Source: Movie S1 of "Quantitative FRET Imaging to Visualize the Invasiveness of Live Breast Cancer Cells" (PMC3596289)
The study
The authors build FRET biosensors for the membrane-anchored matrix protease MT1-MMP, compare their sensitivity and specificity in vitro, and use one of them (AHLR) to image protease activity in single live cancer cells of several lines.

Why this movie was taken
It is an example of the inhibitor washout assay. A live human MDA-MB-231 breast carcinoma cell expresses the AHLR biosensor on the outer face of its plasma membrane. It was pre-incubated with GM6001, a broad MMP inhibitor (5 µM for 12 h in the methods), which was then washed out; the word "washout" is printed on later frames. Left panel: DIC. Right panel: ECFP/FRET emission ratio of the same cell in false colour, blue for low and red for high; cutting of the biosensor separates donor from acceptor and raises the ratio. 100x objective, 37°C, serum-free medium. Frame interval and scale are not given, and no clock is printed.

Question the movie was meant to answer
Does the biosensor ratio differ with the inhibitor present and after its removal, and if so, when and where in the cell?

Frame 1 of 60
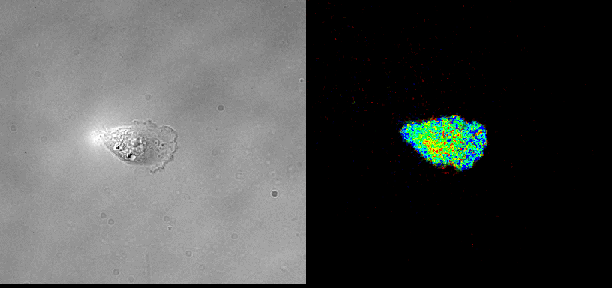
This is a single MDA-MB-231 breast carcinoma cell, an invasive type that carries the protease MT1-MMP in its plasma membrane. The enzyme's zinc-dependent catalytic domain faces outward. In other work, it cuts collagen and activates pro-MMP-2, and cells internalize it by endocytosis and recycle it through endosomes (PMC6599030). The AHLR biosensor sits on the same outer face as a substrate: while intact, its donor passes energy to the acceptor, and cutting separates them and raises the ECFP/FRET ratio. Because a cut is irreversible, the ratio reflects the balance between cleavage and delivery of fresh sensor. GM6001 binds the catalytic zinc reversibly, so intact sensor should build up during pre-incubation and washout should free the protease to cut it.

No washout label is printed yet, so the inhibitor is presumably still present. The ratio is mostly low to intermediate, as expected if most sensor is uncut. The cell is already polarized, with a tapered end, a granular, vesicle-rich body and a broad, thin lamella with a ruffled edge, so blocking MMPs has not abolished protrusion. The ratio is lowest in the two thin regions, the lamella and the tail tip, and higher over the body. That might reflect residual cleavage, but internal sensor or autofluorescence in the thicker body could also contribute. This is the baseline for later comparison.

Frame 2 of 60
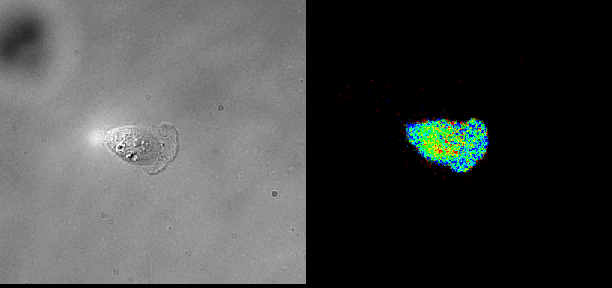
The cell reorganizes its lamella while MMPs are presumably still blocked, since no washout label has appeared. The ragged ruffles along one flank have gone, and the thin protrusion is now gathered into a smoother crescent facing away from the tapered end. This probably reflects Rac- and Arp2/3-driven actin assembly continuing at the front while the flank ruffles collapse. The tapered end and the large vesicles have shifted slightly toward the lamella, consistent with rear contraction, though one small step does not establish sustained migration. Such crawling on a flat surface need not require matrix cleavage, so it can continue under GM6001.

The AHLR ratio keeps its baseline pattern, low to intermediate overall and highest over the vesicle-rich body. Small differences in the lamella are within the pixel noise and its change of shape, so the cell shows no clear change in sensor cleavage.

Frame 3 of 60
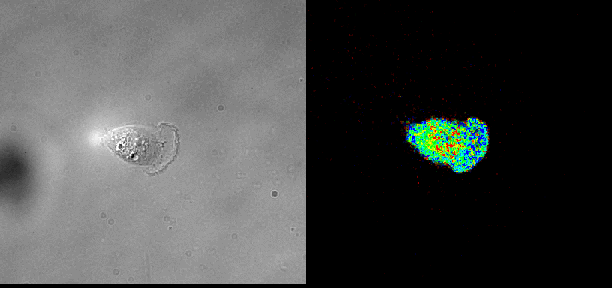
The cell nearly holds its place while it remodels its front, with MMPs presumably still inhibited because no washout label has appeared. The lamella stands out more sharply from the granular body as a thin crescent with a folded rim, and its outer edge has barely advanced. Actin assembly at this edge is probably nearly balanced by retrograde flow and membrane folding. The tapered end and the large vesicles stay almost where they were, so the slight forward shift noted earlier has not continued, and the cell is polarized without clearly migrating.

The AHLR ratio rises a little over the body, where more high-ratio points appear, while the crescent keeps its low values. A change this small in one step does not suggest a general release of protease activity, and it is better read as the frame-to-frame scatter of the baseline than as new cleavage.

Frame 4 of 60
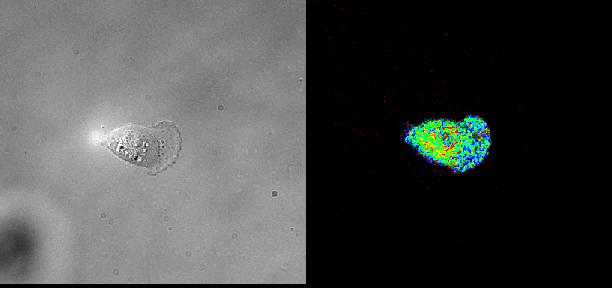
The cell spreads its front again while MMPs are presumably still inhibited, since no washout label has appeared. The folded rim seen a frame ago has flattened into a broader, smoother fan that merges with the granular body, and its leading edge has advanced slightly. Membrane folded back at the rim has probably been drawn into the sheet as actin assembly outpaces retrograde flow, so the lamella is cycling between ruffling and spreading. The tapered end stays put, probably held by rear adhesions, so the cell lengthens slightly rather than crawling. Several round vesicles are now clearer in mid-body, through either organelle movement or a small focus change.

The AHLR ratio keeps its gradient, highest in the body and lowest toward the front. A few high-ratio points appear within the lamella, but they are no larger than the earlier pixel noise, so the spreading brings no convincing increase in sensor cleavage.

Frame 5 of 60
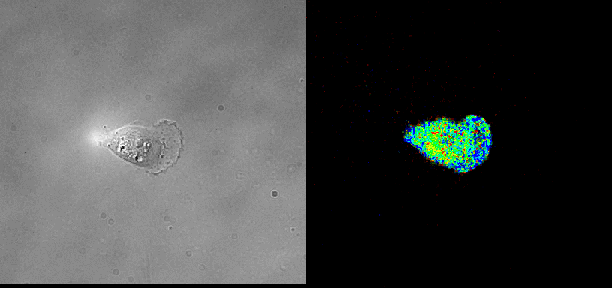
The cell keeps its fan and goes on creeping forward at the front, with MMPs presumably still inhibited because no washout label has appeared. The leading edge gains about as much in this step as in the one before, one to two hundredths of the cell's length, and its rim is slightly more crinkled, so actin assembly probably stays only just ahead of retrograde flow. A faint membrane fold has also appeared along one flank of the body, suggesting that small-scale ruffling is not confined to the front. The tapered end and large vesicles stay almost in place, so the front is advancing without the rear.

The AHLR ratio remains intermediate to moderately high over the body and lowest at the thin margins. There are somewhat fewer of the highest-ratio points in mid-body, but this is within the frame-to-frame noise. The sensor therefore gives no sign of increased cleavage, and the scatter across these frames indicates how large and sustained a later rise must be to be convincing.

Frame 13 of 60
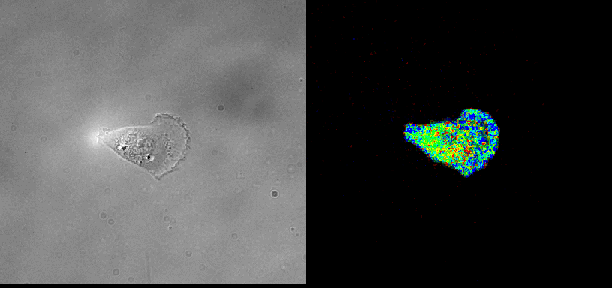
The cell keeps gaining ground at its front while its rear stays anchored, so it is stretching rather than crawling. The front continues the slow advance of the last frames, about one hundredth of the cell's length per frame. The lamella widens into a crescent with a pointed corner on one flank, and the sides of the body straighten toward the tapered end, giving a fan shape. Actin assembly is probably outpacing retrograde flow slightly but steadily, while contractile tension between the rear and the lamella corners pulls the flanks taut. Inside, one large vesicle stays near the rear while another moves forward, so the contents spread out as the body lengthens. A row of small granules at the lamella base, present from the start, moves forward with the lamella.

No washout label has appeared, so MMPs are presumably still inhibited. More high-ratio AHLR points occur in the mid-body and toward the lamella base than before, but their number rises and falls between frames, and the lamella edge stays low. Over the whole cell the ratio shows no trend. Protrusion is therefore proceeding without a matching protease signal at the front.

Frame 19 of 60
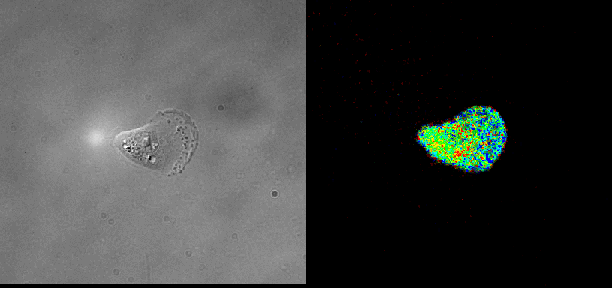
The cell lets go at its rear, turning the earlier stretching into net forward movement. Its lamella first creeps ahead while the tapered end stays fixed; then, within the last frame interval, the tail snaps forward by roughly a seventh of the cell's starting length, leaving a short, blunt rear. Rear adhesions probably failed under actomyosin tension, and the flanks relax into rounder curves. The pointed lamella corner had begun to blunt a few frames earlier, so its loss does not by itself show released tension. The bright blur at the tail tip stays exactly in place. A similar fixed blur appears in this paper's Movie S2, so it is more likely part of the illumination than an anchor. The large vesicles move only a quarter to half as far as the tail, so the rear mainly collapses toward the body. The granules of the lamella base now lie closer to the rim and stand out more sharply. They could include macropinosomes, but focus also changes in this step.

No washout label is present, but focus and background change together with the snap. Handling for the medium exchange may therefore have begun, and flow or a longer gap could have contributed. The AHLR ratio still falls from body to front. The low-ratio tail tip disappears as it retracts and the rear reads slightly higher, which the retraction and refocusing could explain, so this is not convincing new cleavage.

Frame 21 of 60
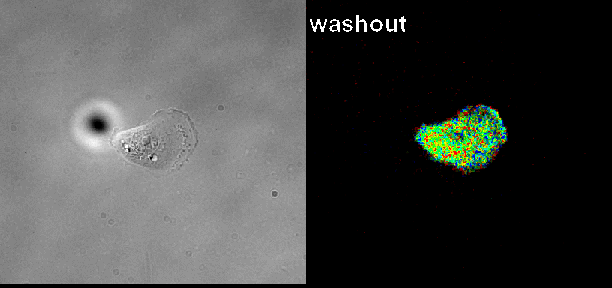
The cell enters the test phase: the washout label first appears at frame 20, so GM6001 is being removed and MT1-MMP already at the surface should begin to regain its catalytic zinc. Intact sensor stored up during inhibition is then available to cut. High-ratio AHLR points become more numerous, first across the mid-body toward the lamella base, then more evenly through the body to the rear. In both labelled frames the whole-cell ratio is higher than in any frame before the tail let go. This is probably early cleavage, but low-ratio points persist, especially in the lamella, and focus and lamella brightness have shifted, so two frames alone cannot settle it. A true rise should build up because cuts are irreversible.

The cell keeps its blunt rear and rounded lamella without net advance, so renewed protease access brings no immediate change in motility. A dark, out-of-focus particle crosses the fixed bright blur behind the tail, like others that drift through the field, and it has no bearing on the cell's adhesion.

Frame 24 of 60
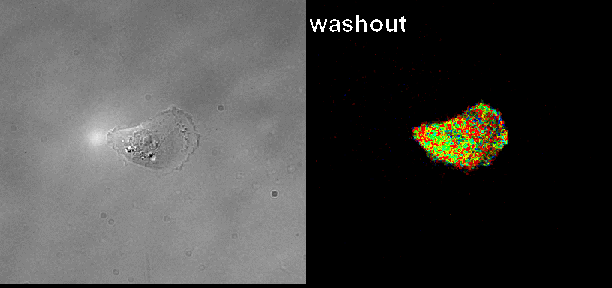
The cell now gives a convincing sign of renewed protease activity: the AHLR ratio keeps rising stepwise over three more frames instead of flickering. High-ratio points multiply in the mid-body and near the lamella base, then spread along the flanks, to the rear tip and into much of the lamella, while low-ratio points dwindle to patches at the front. Pixels at the top of the display scale grow from about a tenth of the cell to nearly a third. As GM6001 leaves, surface MT1-MMP is probably cutting stored sensor faster than fresh sensor arrives. The vesicle-rich rear body now looks more intermediate than the areas around it, perhaps because internal sensor is shielded there, though thin regions are noisy. Acceptor bleaching or the focus change could contribute, but bleaching alone fits poorly with the stable ratio before washout.

The cell also reshapes without net advance. Its rear extends a small, thin, ruffled sheet back over part of the ground it had given up, one flank straightens, and its lamella becomes more angular, so tension and edge activity are being redistributed. This timing does not show that cleavage drives the change, since similar remodelling occurred before washout.

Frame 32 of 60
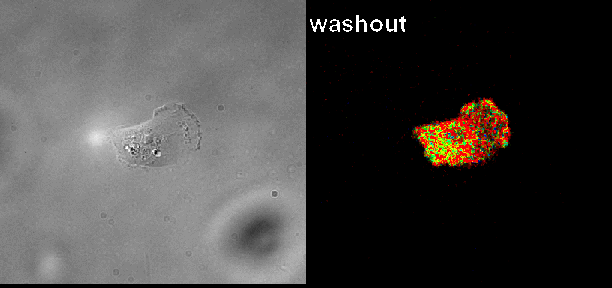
The cell's surface protease is probably now well ahead of the supply of fresh sensor. The AHLR ratio climbs quickly over the first few frames, then more gradually, until high-ratio points dominate the mid-body and much of the lamella and low-ratio points become scarce. Its persistence through flicker and shape change fits accumulating irreversible cuts as GM6001 clears. The vesicle-rich rear also rises but stays more intermediate, supporting the idea that internal, uncut sensor dilutes the surface signal there. Cleaved sensor still tethered to the membrane can diffuse, so this pattern need not mark where cutting occurs, and the dim lamella remains noisy.

The cell also redistributes its edge activity. Its rear corner spreads into a ruffled sheet that blunts the tail, then smooths, while the front narrows into a rounded lobe on one side, with a concave flank behind it and the opposite front edge pulling back. Local actin assembly and cortical tension probably drive this turn, with little net advance. The lobe is not distinctly higher in ratio than the mid-body, so protrusion and cleavage are not clearly coupled.

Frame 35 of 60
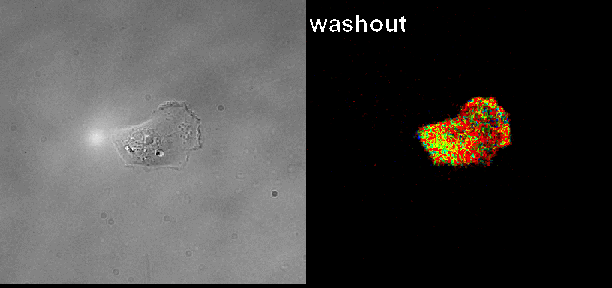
The cell's surface protease and its sensor supply now seem close to balance. The AHLR ratio stays far above its inhibited baseline but has stopped climbing: high-ratio points still dominate the mid-body and lamella base, while the vesicle-rich rear stays intermediate. A few more low-ratio points appear at the rear tip and in the lamella, but no more than flicker would give. Fresh sensor delivery and loss of cut sensor probably now offset cleavage, although the display scale could be saturating and hiding a further rise.

The cell meanwhile starts protruding again on the side where its front had pulled back. A small ruffled patch forms there first, then a thin sheet extends along that flank and ends in an angular corner, leaving a notch beside the older lobe. The straight edges between corners suggest tension between adhesions. The new sheet carries too little signal to show local cleavage, and the vesicles barely move, so this is reshaping rather than migration.

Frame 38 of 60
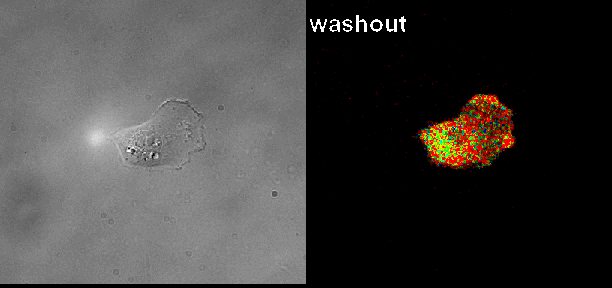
The cell appears to hold its protease-sensor balance, which supports the plateau suggested in the last note. The AHLR ratio rises briefly across the body and front rim, then falls back within one frame, so this is flicker rather than a new burst of cleavage. The ratio stays well above its inhibited baseline, and the vesicle-rich rear remains intermediate. A compact high-ratio patch stands out at one front corner, where the rim is ruffled. Cutting could be concentrated there, but folded membrane also stacks more sensor and makes a thin edge easier to read.

The lamella creeps forward with a scalloped rim, and the notch beside the older lobe becomes shallower, probably as actin assembly fills the gap between protrusions. The rear corner rounds off, suggesting that local adhesion or tension has relaxed, and the rear edge and rearmost large vesicle follow the front by a small amount. The whole cell is therefore crawling slowly while it reshapes. Several vesicles now stand out in the rear body, through regrouping or a focus change.

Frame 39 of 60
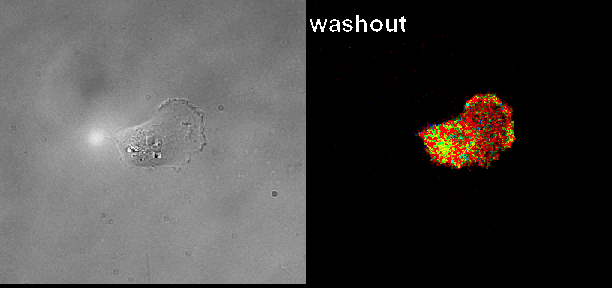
The cell keeps its AHLR ratio on the raised plateau, with sensor cleavage and supply probably still near balance. The compact high-ratio patch at the front corner has already broken up into mixed values. Because a cut sensor cannot be restored, the patch's loss within one frame means diffusion, membrane movement or noise; it no longer supports a stable site of concentrated cutting. The lamella behind the rim looks more uniformly high, but its signal is dim and the value only returns to that of two frames ago, so this is within flicker. The vesicle-rich rear remains the most intermediate region, though it contains more high-ratio points, so any shielding of internal sensor there is only partial.

The older lobe rounds out and the flank behind it curves in more sharply, probably because its edge spreads while cortical tension holds the flank. A short line stands out among the small granules that already lay inside the lamella, perhaps a ruffle moving back from the rim or a row of granules. The tail and vesicles barely move in this single step.

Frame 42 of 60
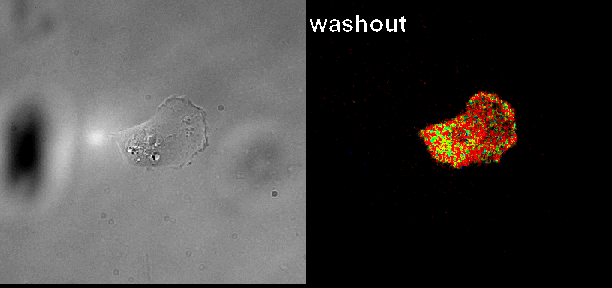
The cell smooths its front while its surface protease stays close to balance with sensor supply. The scalloped lamella rim advances slightly and becomes a more continuous arc, the older lobe merging with the edge beside it, probably as actin assembly fills the gaps between protrusions. The short line inside the lamella lengthens into an irregular band, then reads again as a cluster of small round vesicles. Granules have lain in this part of the lamella since the start, so the change may be focus or regrouping and does not show a ruffle closing into macropinosomes. If some are macropinosomes, such uptake could carry both MT1-MMP and cut sensor inward, one possible route for the sensor loss that a plateau requires.

The AHLR ratio stays high in the mid-body and lamella and mixed in the vesicle-rich rear. Its whole-cell level is now slightly above that of frames 33-36, so cleavage may still be a little ahead of supply, although the step is little larger than the flicker. The vesicle cluster has no distinct ratio signal. The tail holds its place over these frames while the front gains a little, so the cell lengthens slightly.

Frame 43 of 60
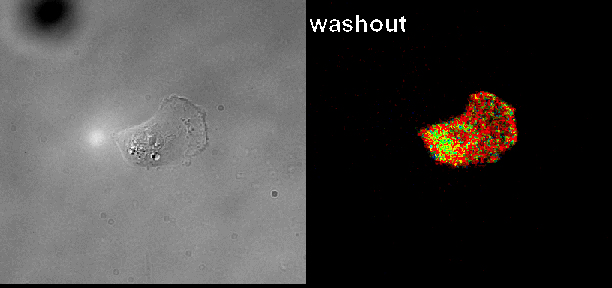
The cell folds its front again instead of keeping the smooth arc of a frame ago. A curved ridge now runs inside the lamella, behind its rim and alongside the small round vesicles, while the outer edge hardly advances. New membrane is probably being lifted and carried back by retrograde flow as fast as actin assembly pushes the edge out. The vesicles persist beside the ridge, as they did before it formed, so they need not come from it. The older lobe becomes more angular and the flank behind it curves in more, probably through cortical tension between the lobe and the stationary tail.

The AHLR ratio stays above its inhibited baseline. The vesicle-rich rear shifts further toward intermediate values, while the lamella keeps its level. More fresh or internal sensor could contribute at the rear, but one frame cannot separate this from flicker. The ridge has no distinct ratio signal, so folding and cleavage remain unlinked here.

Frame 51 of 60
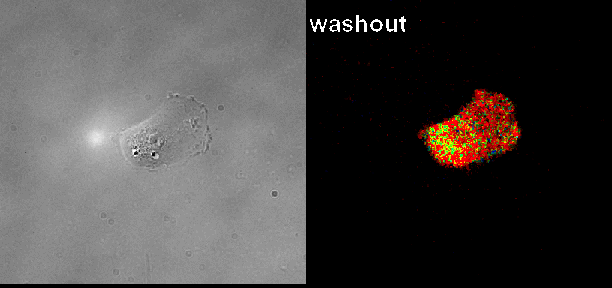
The cell fills in its concave flank and shifts its rear while sensor cleavage and supply seem close to balance. The indentation between the older lobe and the tail shallows, deepens again, then opens into a nearly straight edge over the last few frames. Probably the thin sheet there spreads as cortical tension between lobe and tail eases. The ridge inside the lamella fades and the rim becomes scalloped with small ruffles, so folding has shifted to the edge, with a small net advance. The pointed tail first pulls in to a smooth, rounded rear by about frame 47, briefly leaving a thin strand behind it, and then a thin sheet spreads back out from it. Rear adhesions probably detach and are then replaced by new protrusion. The small vesicle cluster stays near the front; without clear inward movement, its identity as macropinosomes remains unproven.

The AHLR ratio remains far above its inhibited baseline. The vesicle-rich rear fluctuates and ends with somewhat more high-ratio points, so the shift toward intermediate values a few frames ago was not the start of a decline. High-ratio stretches appear along the ruffled rim and then break up, giving no stable site of cutting. The front has gained ground but the rear ends about where it began, so the cell has spread more than it has travelled in these frames.

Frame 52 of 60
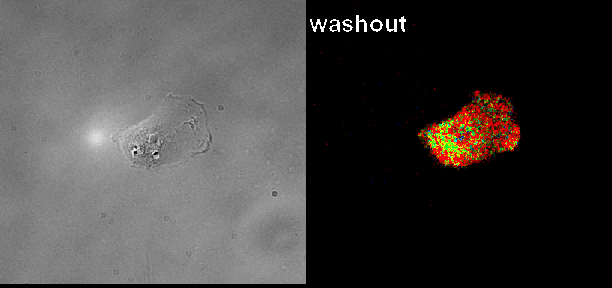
The cell gathers its scalloped rim into a smoother folded edge within one frame and becomes more angular at its front corners. The small ruffles have probably merged or been pulled back by retrograde flow, while tension straightens the edge between adhesions. The vesicle cluster near the front now looks more like a short, irregular fold reaching toward the rim, so some of what I called possible macropinosomes may be folded membrane. The rear corner also draws out into a small point without carrying the body along.

The AHLR ratio stays well above its inhibited baseline, but intermediate points increase in the mid-body and reach the rear point. Fresh sensor could contribute, though this is still within flicker. One front corner forms a compact high-ratio patch; similar patches dispersed earlier, and folded membrane there could strengthen the signal, so it does not establish local cutting.

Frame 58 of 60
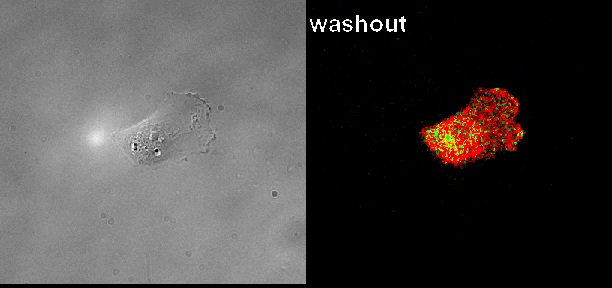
The cell turns its front back into separate, ruffling protrusions. The smooth folded edge breaks into scallops within the first frames, then the older lobe rounds out while the opposite front corner becomes a small ragged lobe, leaving a notch between them. Actin assembly is probably pushing locally while retrograde flow or tension holds back the stretch between. The internal fold breaks into small dots, then reads again as a vesicle-like cluster behind the rim, so folded membrane and vesicles remain hard to separate. The rear point first widens into a thin, folded sheet that keeps its reach, then draws in, leaving a blunter tail. The front gains a few hundredths of the cell's length while the large vesicles hardly move.

The AHLR ratio climbs gradually to its highest values so far. High-ratio points regain the mid-body, and pixels at the top of the display scale rise from a little over half of the cell to nearly two thirds, so the earlier intermediate rise there was flicker rather than a growing supply of fresh sensor. Cleavage therefore probably still runs slightly ahead of supply, although slow acceptor bleaching would look similar. Intermediate points remain concentrated in the vesicle-rich rear. The compact high-ratio corner patch becomes mixed, and an intermediate band along the older lobe's rim comes and goes, so ruffling still marks no stable site of cutting.

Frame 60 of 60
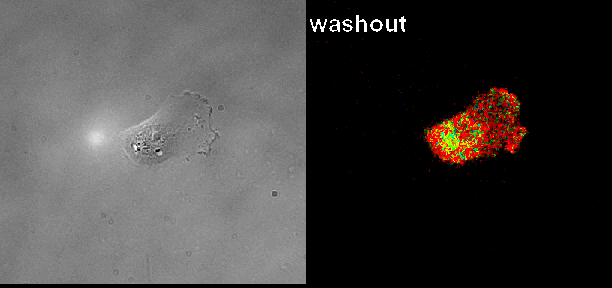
The cell ends the movie with far more cut sensor on display than under inhibitor, and its balance of cleavage and supply is not quite settled. The AHLR ratio reaches its highest whole-cell value at frame 59, then drops in the last frame, where intermediate points gather more tightly in the vesicle-rich rear and spread into the mid-body. Uncut internal sensor could explain that pattern, but a one-frame drop of this size is close to earlier flicker. The small front lobe sharpens into a two-pointed projection with a high-ratio tip, probably through local actin assembly and tension between its corners; similar patches dispersed before. The internal cluster thins and then reappears as scattered dots, so its identity stays open. The rear edge draws forward and becomes rounder, and the rearmost large vesicle follows a little, so the body again moves up behind the front.

Overall, the ratio rises steeply in the first frames after washout across most of the cell, slows by about frame 32, and then drifts upward slightly, with no stable hotspot at the front. This fits MT1-MMP regaining activity, but GM6001 blocks many MMPs, and without re-adding it the movie cannot exclude other proteases or, for the slow late drift, some acceptor bleaching.

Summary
An MDA-MB-231 cell displays MT1-MMP and its substrate sensor, AHLR, on its outer membrane. The ratio reflects the balance between irreversible cutting, delivery of intact sensor and loss of cut sensor. In frames 1-18, with GM6001 presumably present, the ratio stays low to intermediate without a trend, higher over the body than in the thin lamella and tail tip. The front creeps steadily forward while the tail stays fixed, until the tail snaps forward between frames 18 and 19. Focus and background shift in the same step, so the medium exchange may already have begun. The washout label appears at frame 20. The ratio then rises steeply to about frame 25 and more slowly to about frame 32. After a flat stretch it drifts upward slightly until frame 59: pixels at the top of the display scale go from about 6% of the cell before washout to about 45% in frames 32-36 and 60-65% in the late frames. Lobes, notches and folds keep remodelling the front. Against fixed debris, the cell crawls slowly and episodically, with the rear edge following in small retractions and re-extensions.

No clock is printed, so times are frame numbers only.

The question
Yes, the ratio differs. It is low in frames 1-18 and clearly higher after washout. It leaves the baseline range around frames 19-20, is about halfway up by frames 22-23 and has made most of its rise by frame 32. The rise covers most of the cell, most obviously the mid-body and lamella, while the rear body rises less. No stable hotspot appears at the leading edge.

The movie answers whether and when clearly, in frame order only, and where only partly. Cut sensor can diffuse, the lamella signal is dim, and the colour scale saturates over much of the cell, which can hide both further rise and local differences. Attribution to MT1-MMP is also partial: GM6001 blocks many MMPs, and this single cell has no mock wash, inhibitor re-addition or uncleavable sensor to exclude effects of medium exchange, focus or bleaching. Bleaching is unlikely to explain the main rise, because the ratio has no trend before washout. In the paper's Movie S2, which is not a matched control, the ratio over the thick cell centre also shows no sustained rise over 74 minutes of imaging.

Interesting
1. The ratio gradient reverses: the body exceeds the lamella before washout, but the rear body is lower than the rest in frames 32, 43 and 60. An internal, protected sensor pool could dilute the surface signal there. The spreading cell of Movie S2 likewise has a high thin margin and a low thick centre. The reversal is fairly certain, its cause is not. Surface-selective TIRF imaging, or surface labelling of the sensor, would test this.

2. The cell advances both with inhibitor and after washout, and the front moves only about half as fast per frame afterwards, so renewed protease activity does not speed it up. The frame interval across the washout is unknown. In other work, GM6001 only slightly changed HT1080 cell migration on flat collagen but blocked their invasion of collagen gels (PMC1762019). Confidence is moderate for one cell. Tracking many cells on glass and in collagen, with GM6001 or mock wash, would test it.

3. The rise nearly levels off although cutting is irreversible. Sensor turnover could balance most cleavage, or the display may saturate, and the slow late drift could be continued cutting or acceptor bleaching. The granules behind the lamella rim are present throughout, so they are not good evidence for uptake after washout. Confidence is low. Raw donor and acceptor intensities, dextran uptake, and blocking secretion or endocytosis would separate these explanations.

